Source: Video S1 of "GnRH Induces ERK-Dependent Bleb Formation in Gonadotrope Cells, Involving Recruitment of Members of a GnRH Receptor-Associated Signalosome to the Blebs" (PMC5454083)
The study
The authors treat cells of the LβT2 line, an immortalized pituitary gonadotrope line, with the hormone GnRH and other ligands or inhibitors. They use live imaging to follow cell behaviour and the location of proteins linked to the GnRH receptor.

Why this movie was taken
It is part of the basic description of the response to GnRH. The cells were serum-starved (0.1% FCS) for 16 h, then given 10 nM GnRH, and kept at 37°C in 5% CO2 on a Leica TCS STED confocal microscope with a 63x objective. The frames show one grey transmitted-light panel with no fluorescence visible, so no marker is reported here. The caption gives 0–30 min of GnRH. The methods give 10 s between images, but the file has only 29 frames, so the real spacing between them is uncertain. No clock or scale bar is printed, and it is not stated whether the first frame is before or just after GnRH addition.

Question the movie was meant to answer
Does the shape or surface of the cells change during GnRH treatment, and if so how, where and when?

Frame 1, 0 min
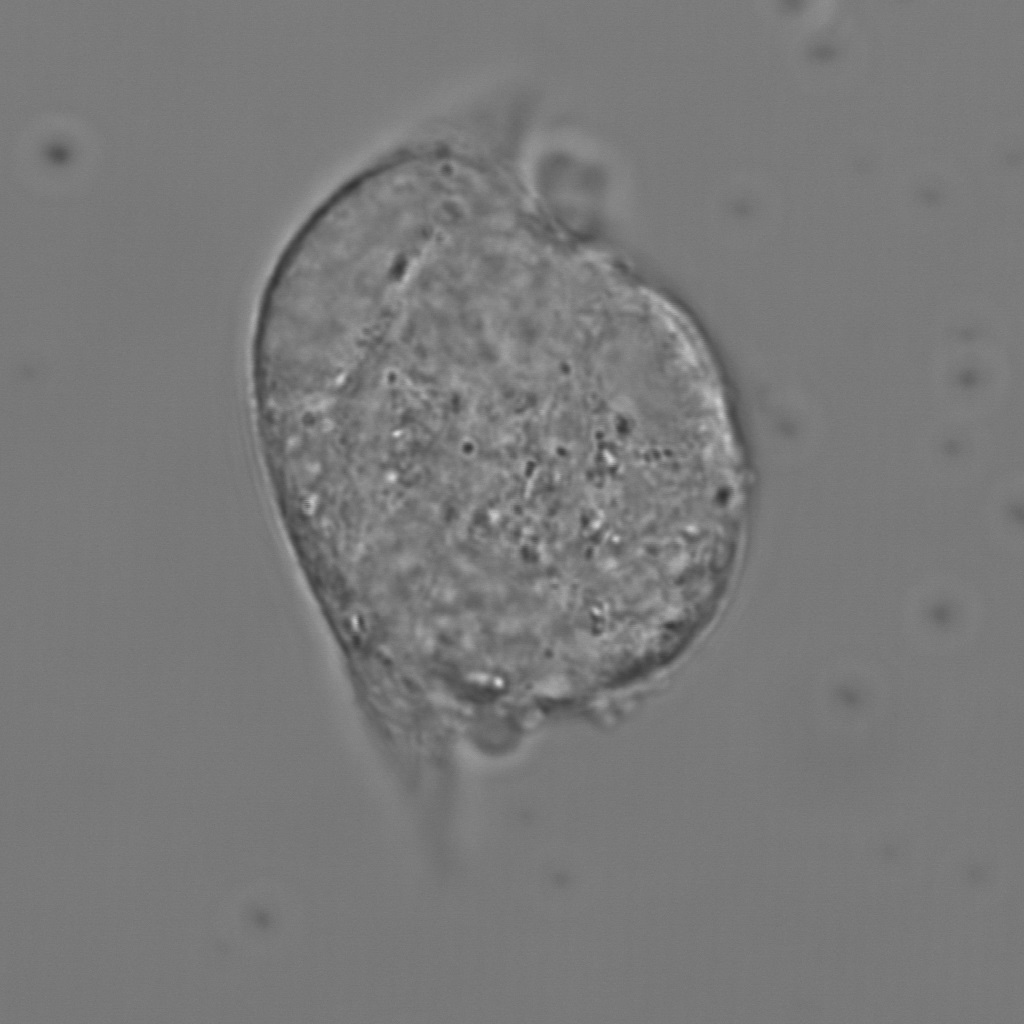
LβT2 gonadotropes make luteinizing hormone and store it in secretory granules, and they respond to hypothalamic GnRH. From other work, the GnRH receptor couples mainly through Gq to phospholipase C, which raises calcium, activates PKC and MAP kinases and drives exocytosis. These signals can also reach Src, Rho-family GTPases and the actomyosin cortex, the contractile layer that holds the plasma membrane in shape. The experiment asks whether 10 nM GnRH remodels that surface. Starvation should have lowered background growth-factor signalling, so a change would be easier to attribute to the hormone, although no untreated control is shown here.

The gonadotropes form a compact group, probably two or more cells, since an oblique granular seam inside looks like a cell–cell border. Their free edges are mostly smooth and convex, consistent with a cortex under even tension and firmly attached to the membrane. Thin, tapered sheets at two opposite ends probably anchor the group to the substrate. Small refractile granules crowd the cytoplasm, but without a marker, secretory granules cannot be told from lysosomes or lipid droplets. The surface is not entirely quiet: one rounded protrusion sits beside the upper sheet and a smaller one at the lower margin. These could be existing blebs or attached debris, and serve as the baseline.

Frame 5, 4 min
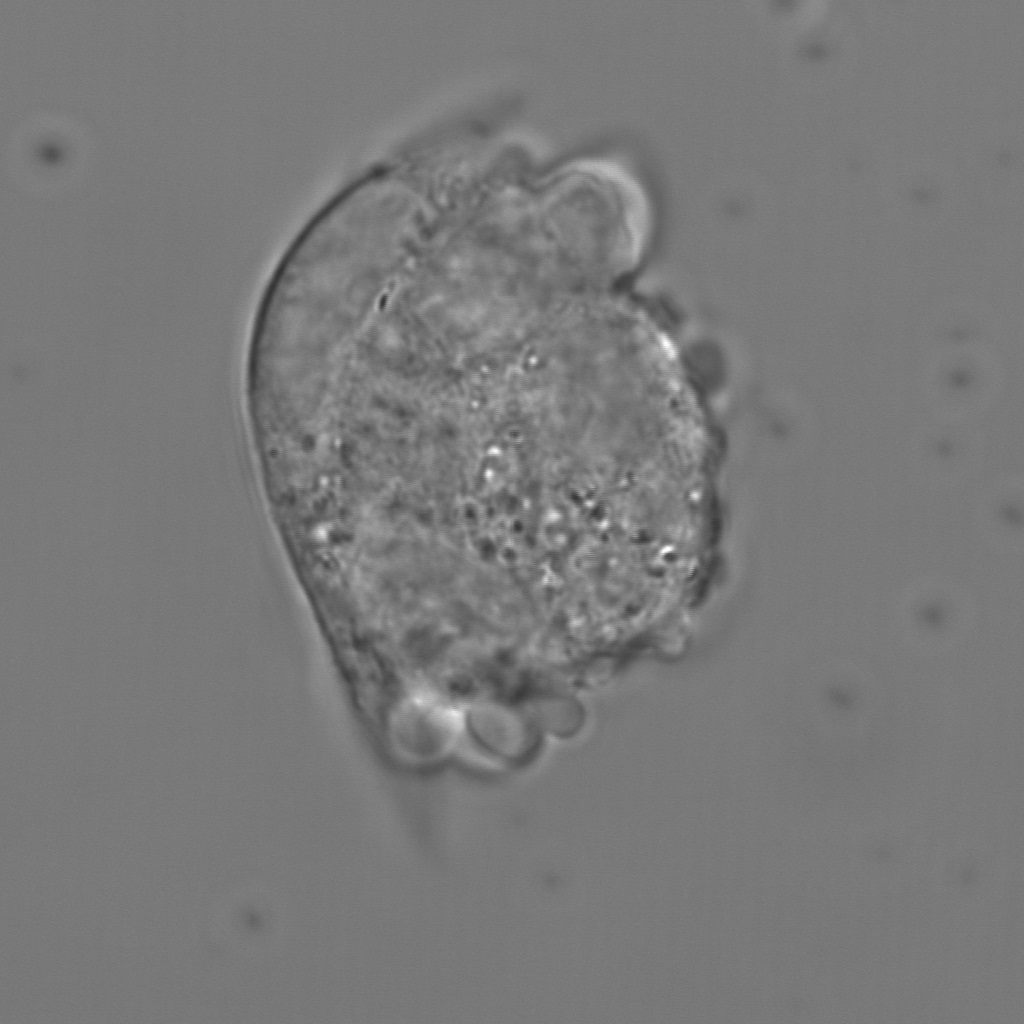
The gonadotropes are now blebbing vigorously, which suggests that the actomyosin cortex is contracting and, where membrane attachment is weak, internal pressure is pushing the membrane out. Blebs enlarge first at the two ends, beside the anchoring sheets, becoming smooth, almost granule-free spheres by about 3 min. By 4 min the lower end carries a cluster of three, the upper end has a broad lobe, and small bulges scallop the previously smooth free edge between them. That edge has also drawn slightly inward, consistent with contraction. The protrusions that I left open as possible debris now look like active bleb sites.

The outer edge of the cell across the seam stays smooth, so the response is local, perhaps differing between cells or limited by adhesion there. GnRH signalling through Rho kinase and myosin is a plausible driver, but neither is visible here, and without an untreated control spontaneous or stress-induced blebbing remains possible.

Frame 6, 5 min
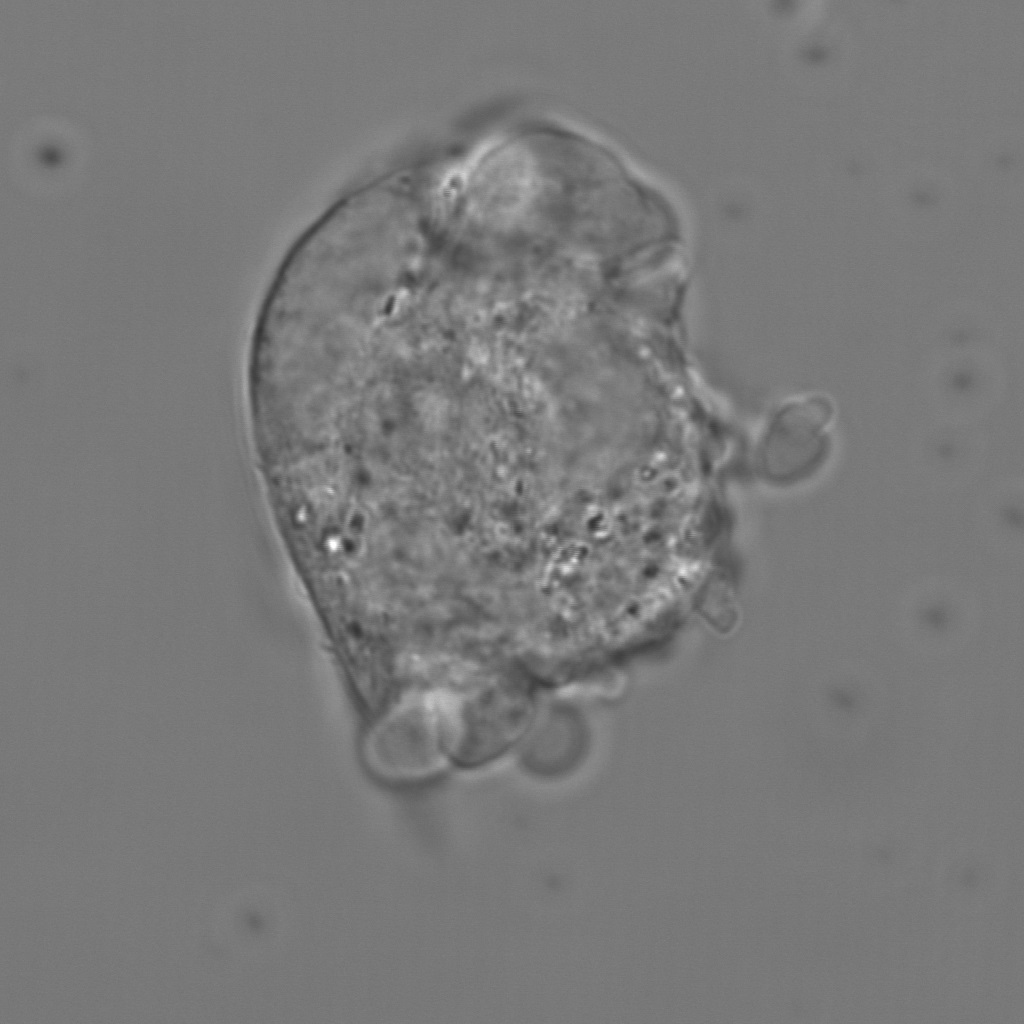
The gonadotropes' blebbing has intensified, with cytosol still being driven into places where the membrane has come away from the cortex. The lobe at the upper end has spread within about a minute into a broad, granule-poor dome with a cleft at its base. This suggests that detachment ran sideways along the cortex or that neighbouring blebs merged. Along the scalloped free edge, one protrusion now stands well clear of the cell on a narrow neck and carries a smaller bud. A bud on a bleb probably marks a weak spot in newly forming cortex, though shedding is possible if the neck thins. I cannot tell whether it grew from the earlier bulge there.

The lower cluster persists with altered shapes, and its middle bleb now holds dark granules, so organelles can apparently follow the cytosol in. The edge across the seam remains smooth, so the response is still local. The cell body keeps its outline and granular interior, with no sign of general collapse, but this alone cannot exclude stress.

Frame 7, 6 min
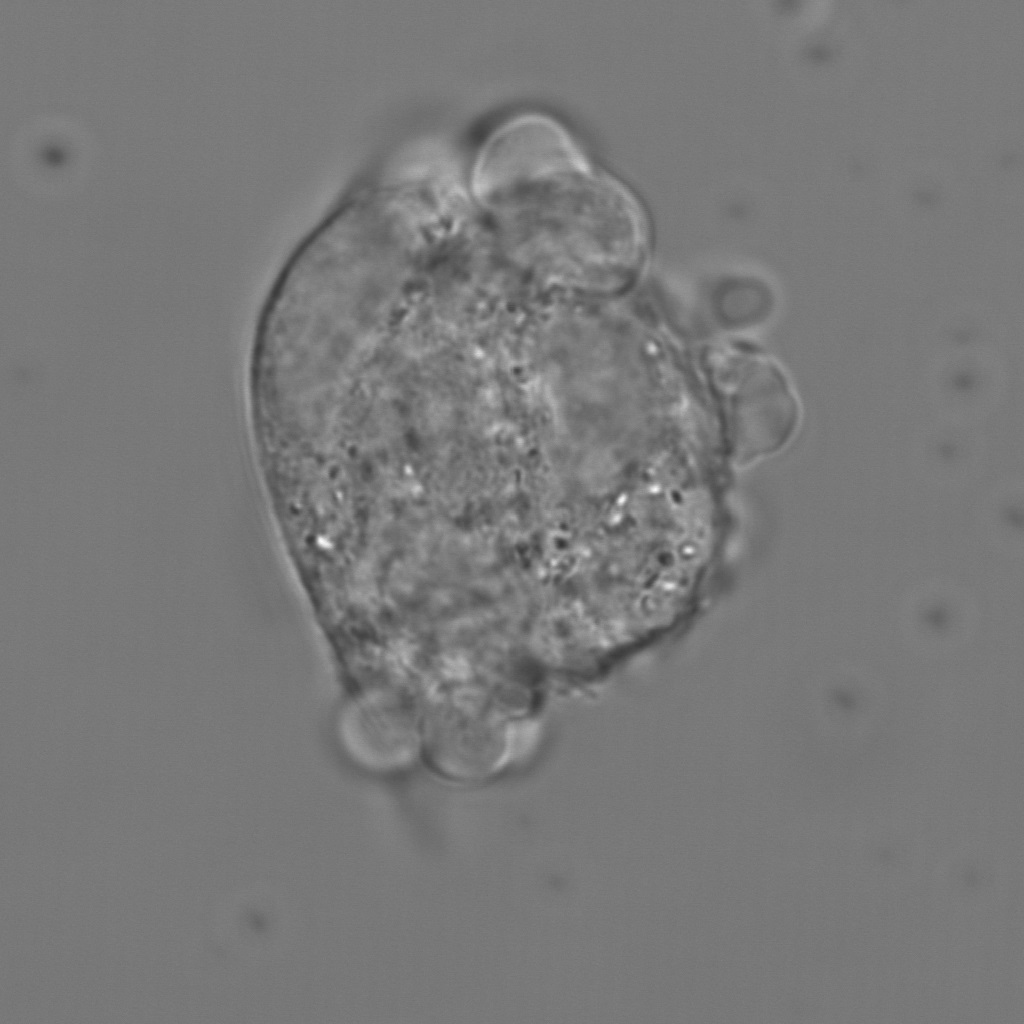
The gonadotropes' blebs are now turning over, some shrinking while others inflate, which fits a cortex that reassembles under detached membrane, contracts and pulls it back. At the upper end, the broad dome has drawn in at its outer shoulder and its contents look more textured, while a clear, smooth bleb has swollen from its top. Contraction of the older lobe may have forced cytosol through a weak spot into the new one.

On the free edge, a broad-based bleb has replaced the necked protrusion, and the small bulge further down is gone, probably retracted. A small round profile nearby could be a shed bud or an out-of-focus bleb; one-minute spacing cannot settle which. In other cells, bleb cycles also take about a minute or two.

The cell across the seam keeps its smooth outer flank, but a faint bulge near its upper end hints that blebbing may be starting there. A smooth oval area, probably a nucleus, looks intact, with no sign of fragmentation.

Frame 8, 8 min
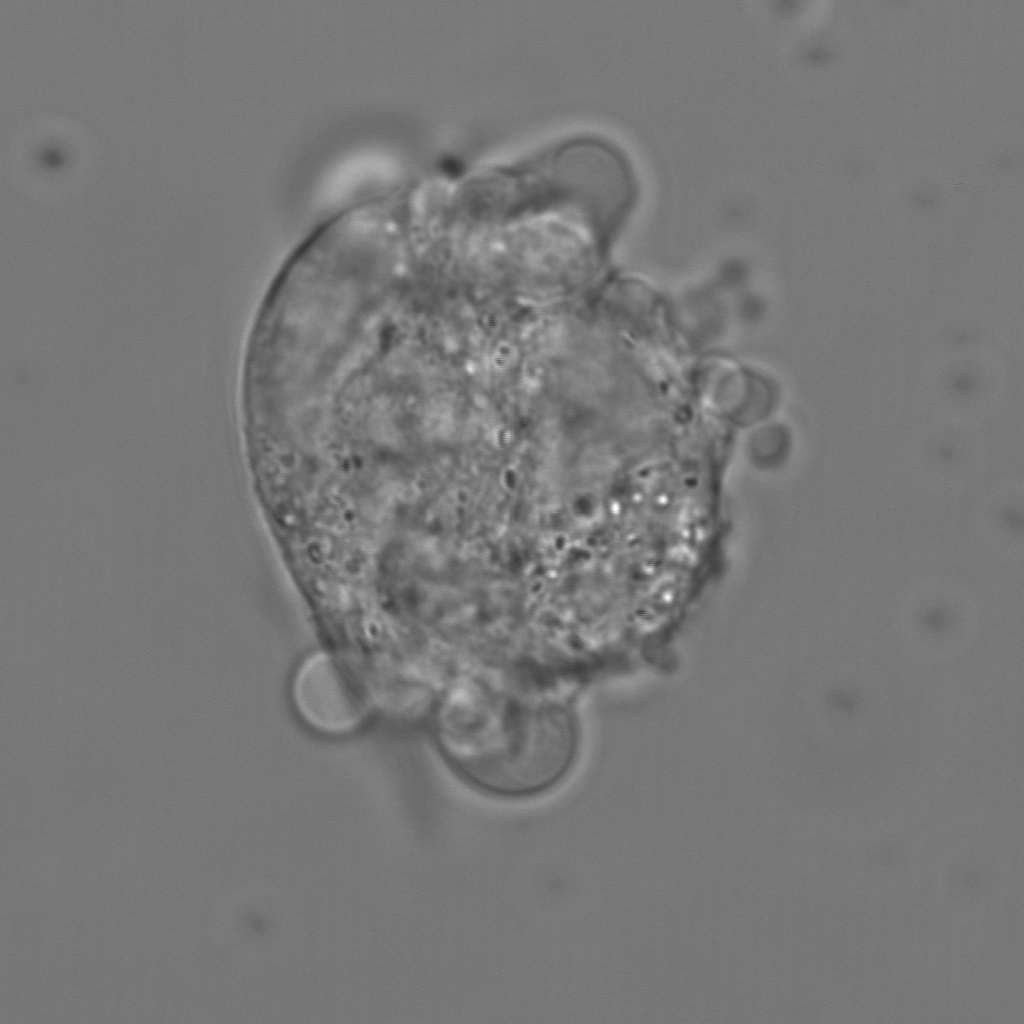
The gonadotropes are still cycling through blebs, and one step of about a minute shows both halves of the cycle. At the upper end, the dome that was becoming textured has largely sunk back into the cell margin and its clear cap is no longer distinct. A new smooth bleb now stands at its outer shoulder. This fits a rebuilt cortex pulling old membrane in while pressure opens a weak site beside it. At the lower end, the middle bleb has swollen into a large smooth one. The broad bleb on the free edge has given way to smaller ones, and several small round bodies lie near it. Some may be shed fragments, but out-of-focus blebs remain possible.

The cell across the seam now appears to be involved: a large out-of-focus bleb stands at its upper end, and a clear sphere at its lower corner. Its long flank stays smooth and bows slightly outward, so blebbing still favours the ends, where cortex attachment is probably weaker. The group looks a little rounder without covering more area apart from its blebs, so raised contractility or loosened adhesion fits better than swelling. Adhesion probably is loosening: the upper sheet has dwindled to a small dark remnant and the lower one is faint.

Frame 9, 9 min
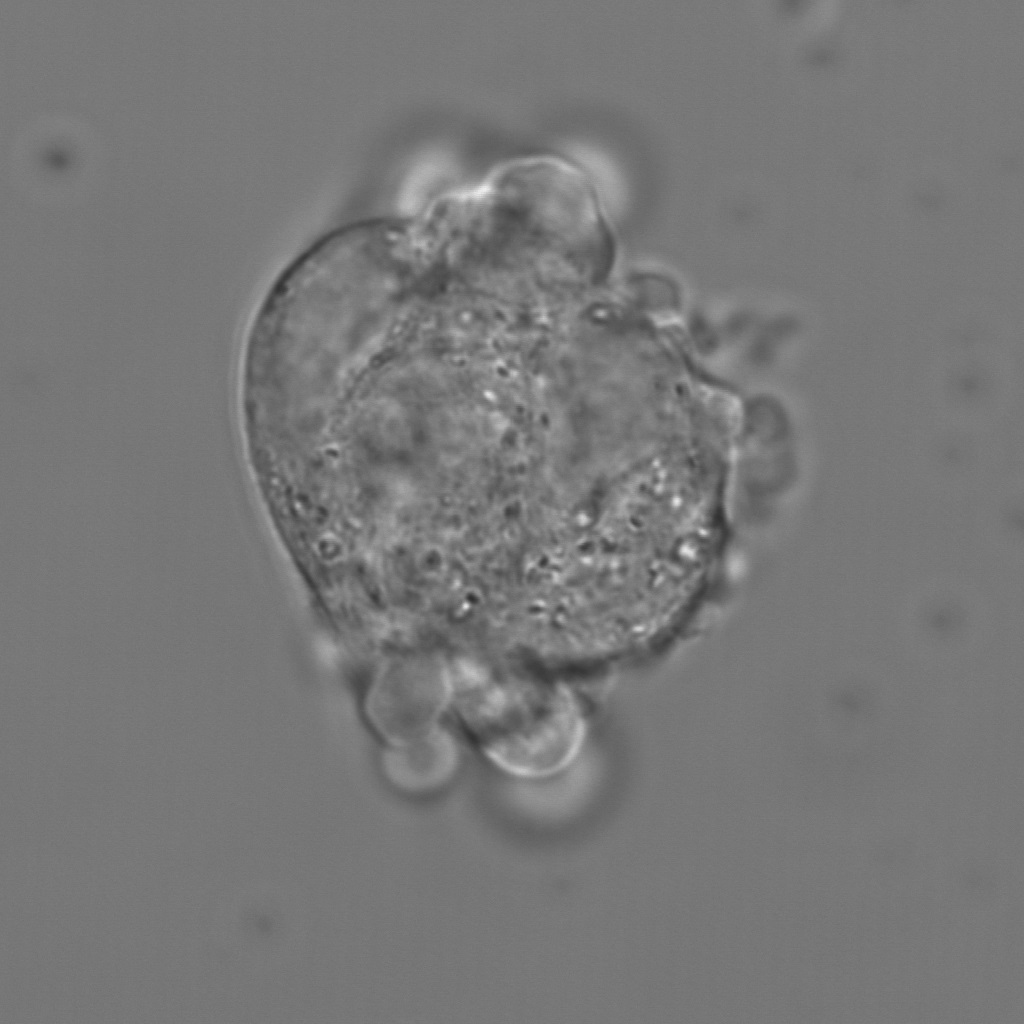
The gonadotropes keep blebbing without net growth: sites recur at the same ends while individual blebs last about a minute or less. In the cell across the seam, the clear sphere at its lower corner has gone, leaving only a faint spot, and its upper bleb is no longer seen where it was. Its margin there is smooth again, so the membrane has probably been drawn back onto rebuilt cortex. New blebs have meanwhile opened beside the lower cluster, one bulging beyond another.

At the upper end, the clear shoulder bleb has given way to a broader lobe with granular contents on one side, flanked by out-of-focus blebs. The free edge has lost its paired blebs and is now drawn into straight stretches with a blunt corner, as if contracting cortex were pulling against a remaining attachment. The rounded body beside it may be a displaced bleb or shed material; focus differences prevent a firm call. The lower tapered sheet is no longer visible beyond the blebs, and the upper end of the cell bodies sits lower than at the start, so the group is probably losing its end anchors and contracting rather than swelling.

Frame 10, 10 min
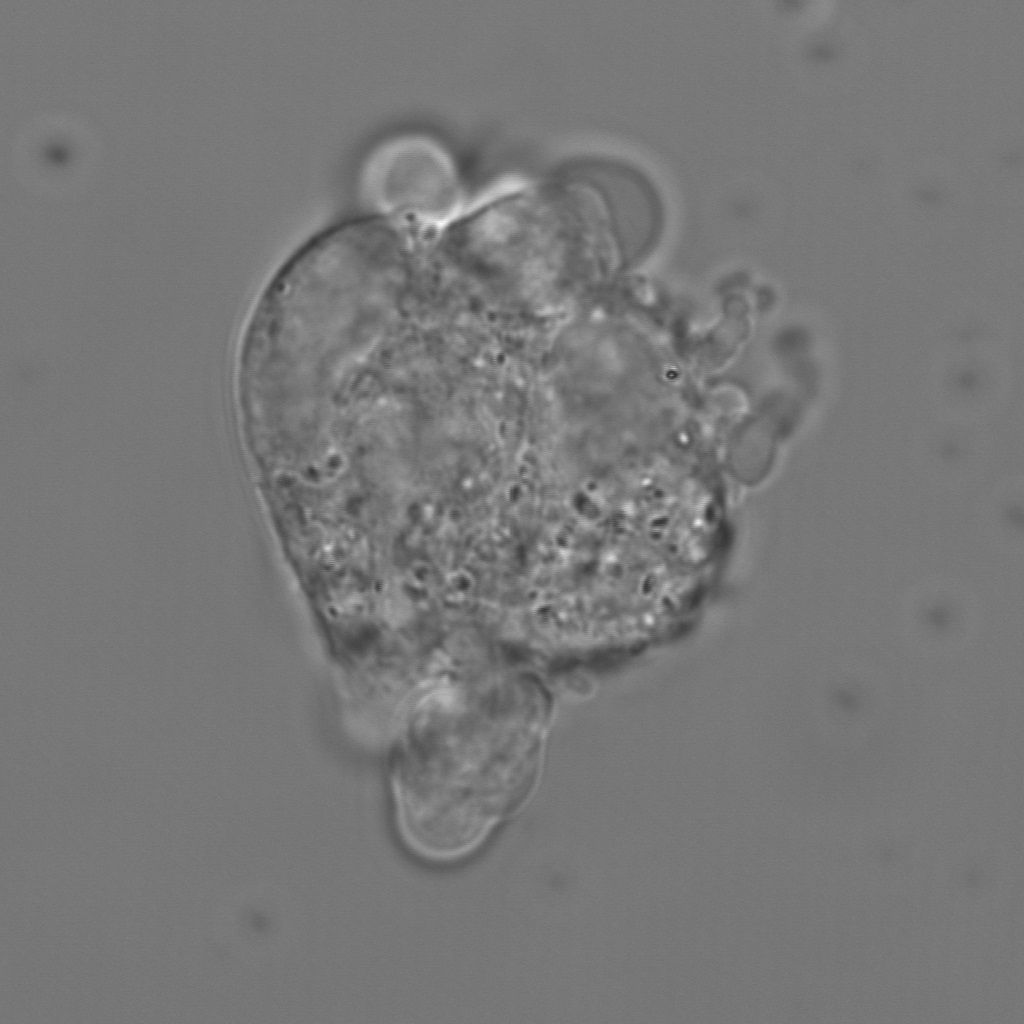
The gonadotropes are now pushing more cytoplasm into fewer, larger protrusions at their ends. At the lower end, one long lobe has replaced the separate blebs. Its textured contents suggest that neighbouring blebs merged, or that cortex gave way across a wider base and let cytoplasm and small organelles follow. It is among the largest protrusions so far, so bleb size is not fixed even though the main bodies show no obvious swelling.

At the upper end, a clear crescent lies outside the granular lobe, whose old margin remains as an inner arc. Membrane may have peeled from rebuilt cortex, but a bleb at another depth could overlap it. The sphere near the seam may likewise be the earlier blurred bleb, now closer to focus.

The free edge's blunt corner has broken up into small blebs and beaded projections. Some bodies I considered shed now appear tethered. The outer flank across the seam stays smooth.

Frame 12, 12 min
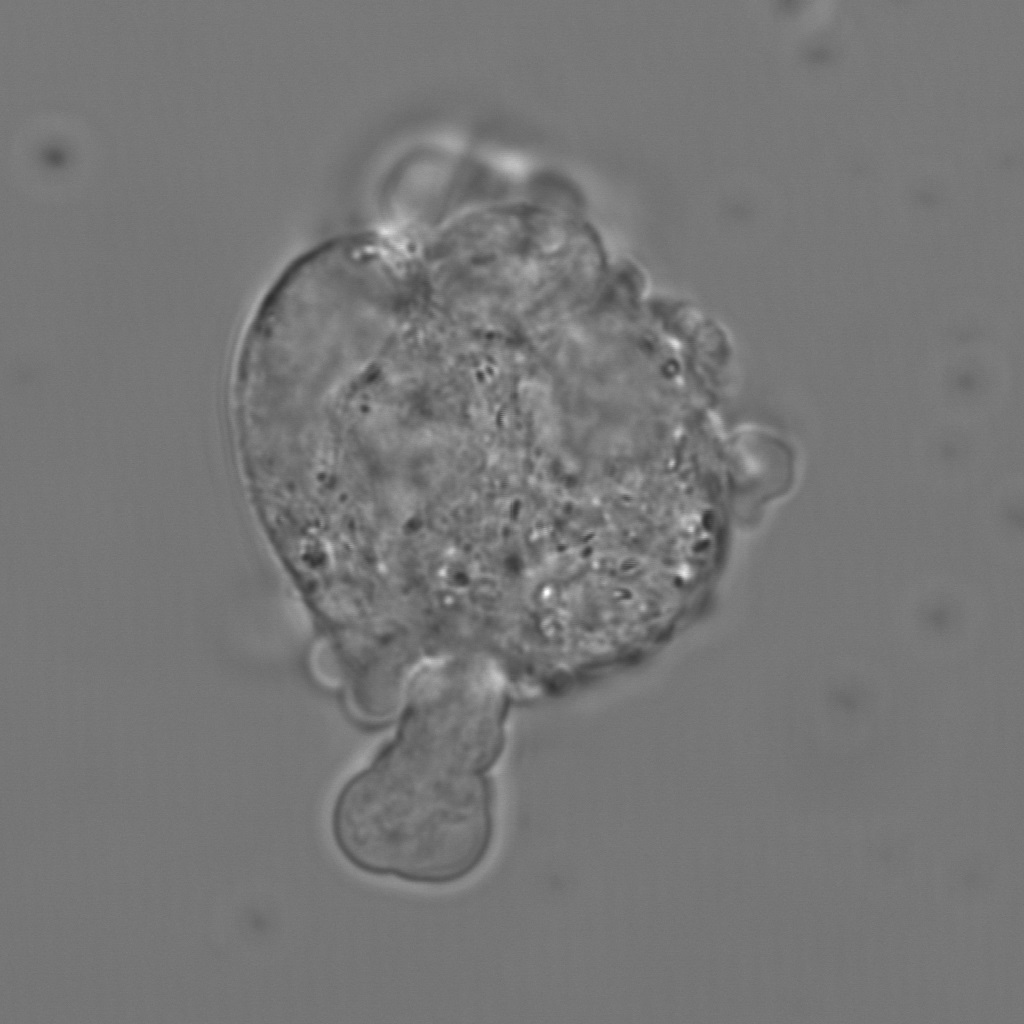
The gonadotropes are sustaining one long protrusion while shorter blebs keep turning over. At the lower end, the lobe first rounds into a sphere beyond a narrower neck, then becomes a two-lobed head on a thick stalk about 40% as long as the cell bodies were at the start. It has outlasted most earlier blebs. Cortex probably rebuilds and tightens around the stalk while weaker membrane at the tip yields again, sending cytoplasm outward. Its contents are finely textured, so it is not just clear fluid, but distinct refractile granules are only about a third as dense as in the cell body. Larger organelles therefore seem to enter less easily. Some fine texture could also be folded membrane.

At the upper end, clear lobes expanded within a minute, then gave way to a smooth granular dome with blurred blebs beyond it, consistent with rapid retraction. The cell across the seam reopened a clear bleb at its lower corner, which has since shrunk beside a smaller one. This again points to a recurring weak site.

The free edge's beaded chain first reached further out, still tethered, and is now replaced by short attached blebs, favouring retraction, although loss out of focus is possible. The smooth outer flank and nucleus-like area persist, without obvious cell breakdown.

